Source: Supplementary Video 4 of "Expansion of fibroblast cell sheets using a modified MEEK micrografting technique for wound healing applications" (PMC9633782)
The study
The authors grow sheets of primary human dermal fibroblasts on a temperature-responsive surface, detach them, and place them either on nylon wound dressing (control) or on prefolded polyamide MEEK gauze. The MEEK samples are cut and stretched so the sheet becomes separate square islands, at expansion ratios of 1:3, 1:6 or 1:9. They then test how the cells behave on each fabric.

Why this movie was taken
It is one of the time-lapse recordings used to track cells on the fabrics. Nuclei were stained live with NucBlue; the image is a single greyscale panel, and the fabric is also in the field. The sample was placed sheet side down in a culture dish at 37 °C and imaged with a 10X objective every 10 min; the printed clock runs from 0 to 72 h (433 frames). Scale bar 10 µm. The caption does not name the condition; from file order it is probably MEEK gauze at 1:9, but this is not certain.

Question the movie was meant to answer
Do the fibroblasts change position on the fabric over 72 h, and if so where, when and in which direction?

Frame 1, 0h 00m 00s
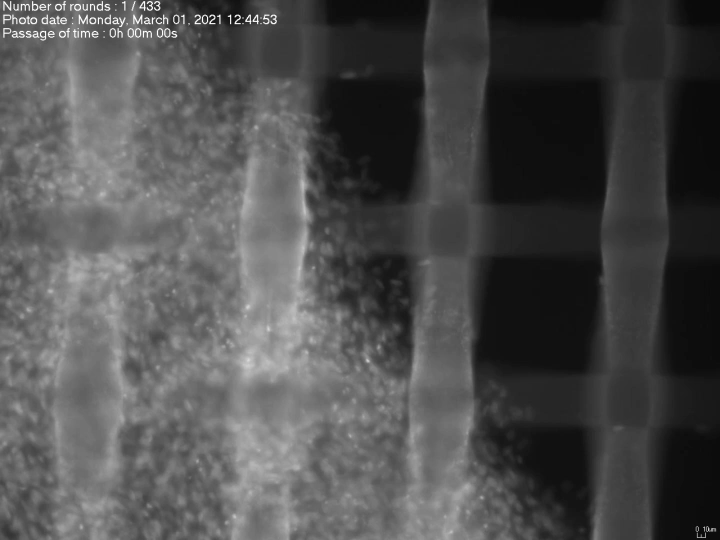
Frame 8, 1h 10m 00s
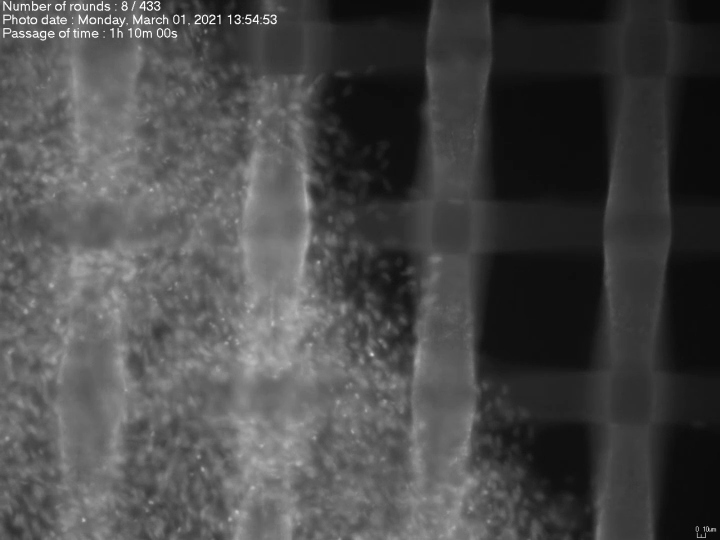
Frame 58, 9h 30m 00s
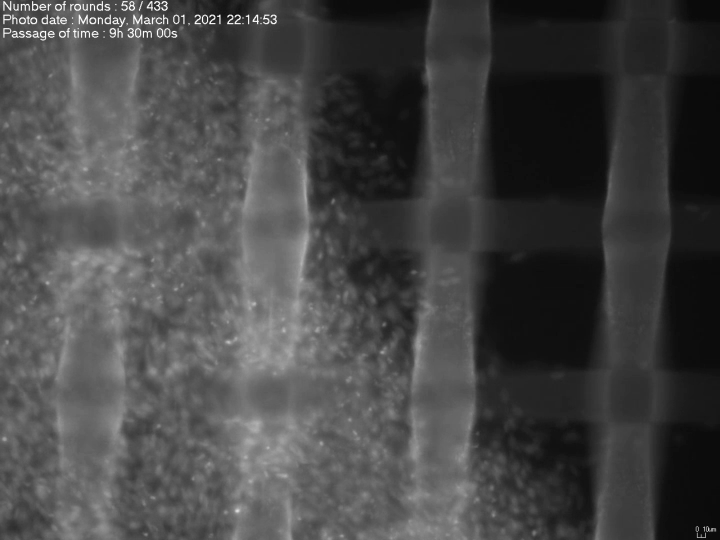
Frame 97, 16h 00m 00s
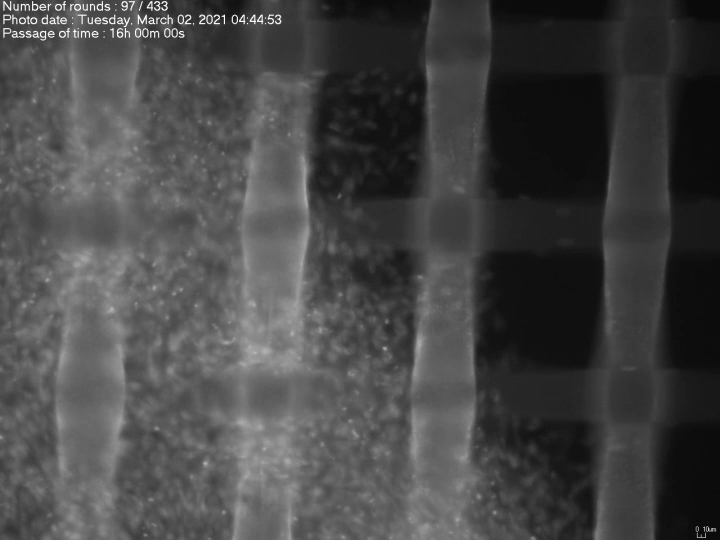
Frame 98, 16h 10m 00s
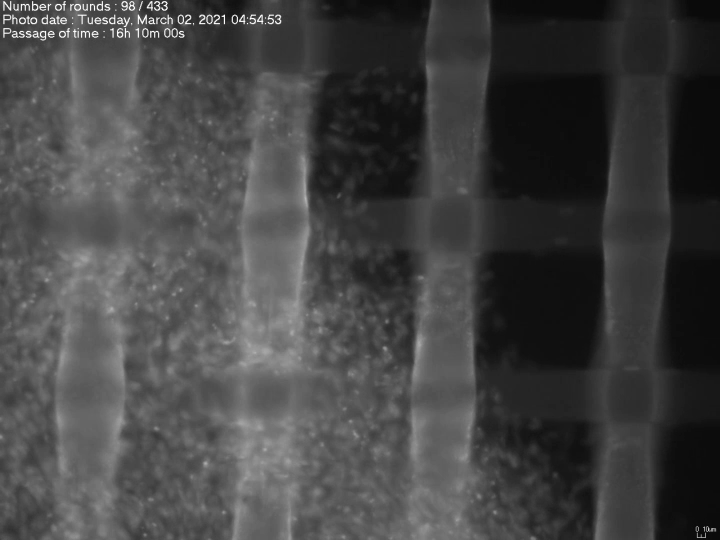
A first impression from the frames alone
Threads under the sheet are progressively uncovered: nuclear signal clears from thread surfaces and crossings. Seen: at 0 h the base of the second thread and its lower crossing are veiled by bright nuclei and haze. By about 35-45 h the crossing stands out as a clean dark square with bright rims, the thread edges sharpen, and the dark band of the cross-thread reaches farther into the sheet. Openings between threads keep their nuclei. Inference: cells may be leaving the fabric, or the sheet may be settling from the threads toward the dish, which would be the wanted transfer of cells from carrier to wound bed. Dye fading or slow focus drift could give part of this, but the change is strongest at threads and crossings.

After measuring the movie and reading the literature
Threads sharpen mainly with focus and fading
Under a skin-cell sheet on nylon mesh the threads become clearer over three days, but a cell-free thread beside the sheet comes into focus over the same hours and the stain fades in the openings too; a modest extra loss of signal remains at 8 of 9 thread regions, and its cause could not be tested.

Three tests that would settle this finding cannot be run on the movie: a focus series, a cell count on lifted fabric and dish, and a bleaching control. What follows is one field, and Figure 5 shows that it is the nylon control, not MEEK 1:9.

The change is visible. The second thread's lower crossing is veiled at the start and a clean dark square by 35-44 h. Much of that appearance does not require cells to leave. On the one thread outside the sheet, 4 of 6 edges sharpen, for example from 4.7 to 2.1 px, while the 2 crown edges soften, mostly between about 8 and 56 h. A bare crossing is a dark square all along. The stain fades everywhere: openings lose 36-46 % of their mean signal. Edge sharpening is therefore not evidence of clearing.

A selective part remains. In 8 of 9 thread regions the fabric-subtracted signal falls more than in adjacent openings, by 9-26 %; in the ninth, the first thread's lower segment named by the first reader, it falls less. Texture relative to openings falls in 9 of 9 regions and below every opening in 8. Spot counts are weaker: 4 of 9 fall more than any opening and 5 overlap them, among them the second thread's base, 62 to 55. Fabric-subtracted texture at the lower crossing does not show clearing until late. Close views of one cross-thread show nuclei early and almost none late.

Why these regions lose more is untested. Cells may move off, settling fabric may press them aside or carry them out of focus, or late cells may lie behind the threads. No cell was tracked off a thread, kymographs show no obvious flow away from the crossing, and counts in 5 of 6 sheet openings fall. Bulk transfer by 72 h fits poorly with the paper's own 1.26 % reattached confluency from nylon at day 3, measured on separate samples.

None of the other 3 movies uses this mesh. Fibres emerge in 2 of 3, but bare fabric or brightness changes as well.

The paper shows these frames without remarking on the threads; Figs 6 and 7 and Fig S1 were read only as text. The nearest related papers opened concern sheet transfer by membrane and vertical migration from a film. What would be new is only an uneven loss across a weave, and it is not shown to be biological. I judge the visible effect mainly fading and focus, at about 65 %.

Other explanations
1. Cells leave threads for openings or dish. For: selective loss in 8 of 9 regions; an empty opening gains nuclei. Against: 1 of 9 opposite; 5 of 9 spot counts overlap openings; kymographs show near-stationary streaks and no obvious stream from the crossing; counts in 5 of 6 sheet openings fall. Cells were not tracked off a thread. About 30 % as a contributor.
2. Fabric and sheet settle onto the dish, and cells are squeezed aside or carried out of focus. For: the fabric's focal change; mean loss greatest at cross-threads. Against: cannot be told from objective drift; which side of the weave faces the objective is not established. About 30 %.
3. Late cells lie behind cross-threads and are masked. For: late nuclei stop near a cross-thread edge (1 stretch viewed). Against: sheet-side-down mounting; nuclei are seen in front of it early. About 15 %.
4. Bleaching alone: rejected, since it cannot sharpen a bare thread. About 5 %.
5. Cell death: small bright puncta late, not counted; no viability marker. About 10 % as a contributor.
Rivals 1-3 can act together.

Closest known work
Nearest opened: PMC9633782 (source, text read): same field in Fig 5 and dish reattachment in Fig 2b; no analysis of thread surfaces. PMC4859842 (opened, passages): fibroblast sheets moved with Immobilon-P or SUPRATHEL membranes and re-adhered; same carrier-to-dish aim, but no open weave, and the passages read describe no thread-resolved time-lapse. PMC10867686 (opened, passages; a commentary): vertical 'interfacial cell migration' from a parylene film to a target; same transfer idea, different carrier. PMC5811544 and PMC11468280: seen in search results only. Left as new if the selective part were real: only that loss is uneven across a weave, greater at cross-threads than in openings. Searches found no such report, which is weak evidence.

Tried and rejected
Phase correlation for drift was misled, probably by the fixed scale bar; replaced by edge fits and patch matching. Cumulative patch tracking reported a false 34 px slide on the bare thread and was dropped for cell motion. Edge fits on cell-covered threads and horizontal edges often failed and are not used. Fabric-subtracted texture is driven to zero in some regions and even rises at the lower crossing relative to openings until about 56 h (0.79 at 72 h), against clearing there; not relied on either way. Sheet pulling apart at crossings: no diverging motion seen in kymographs. My first version gave the spot counts as selective at all cross-threads; 2 of 4 stretches overlap the openings, so that is withdrawn. One field, no replicate, no significance test.

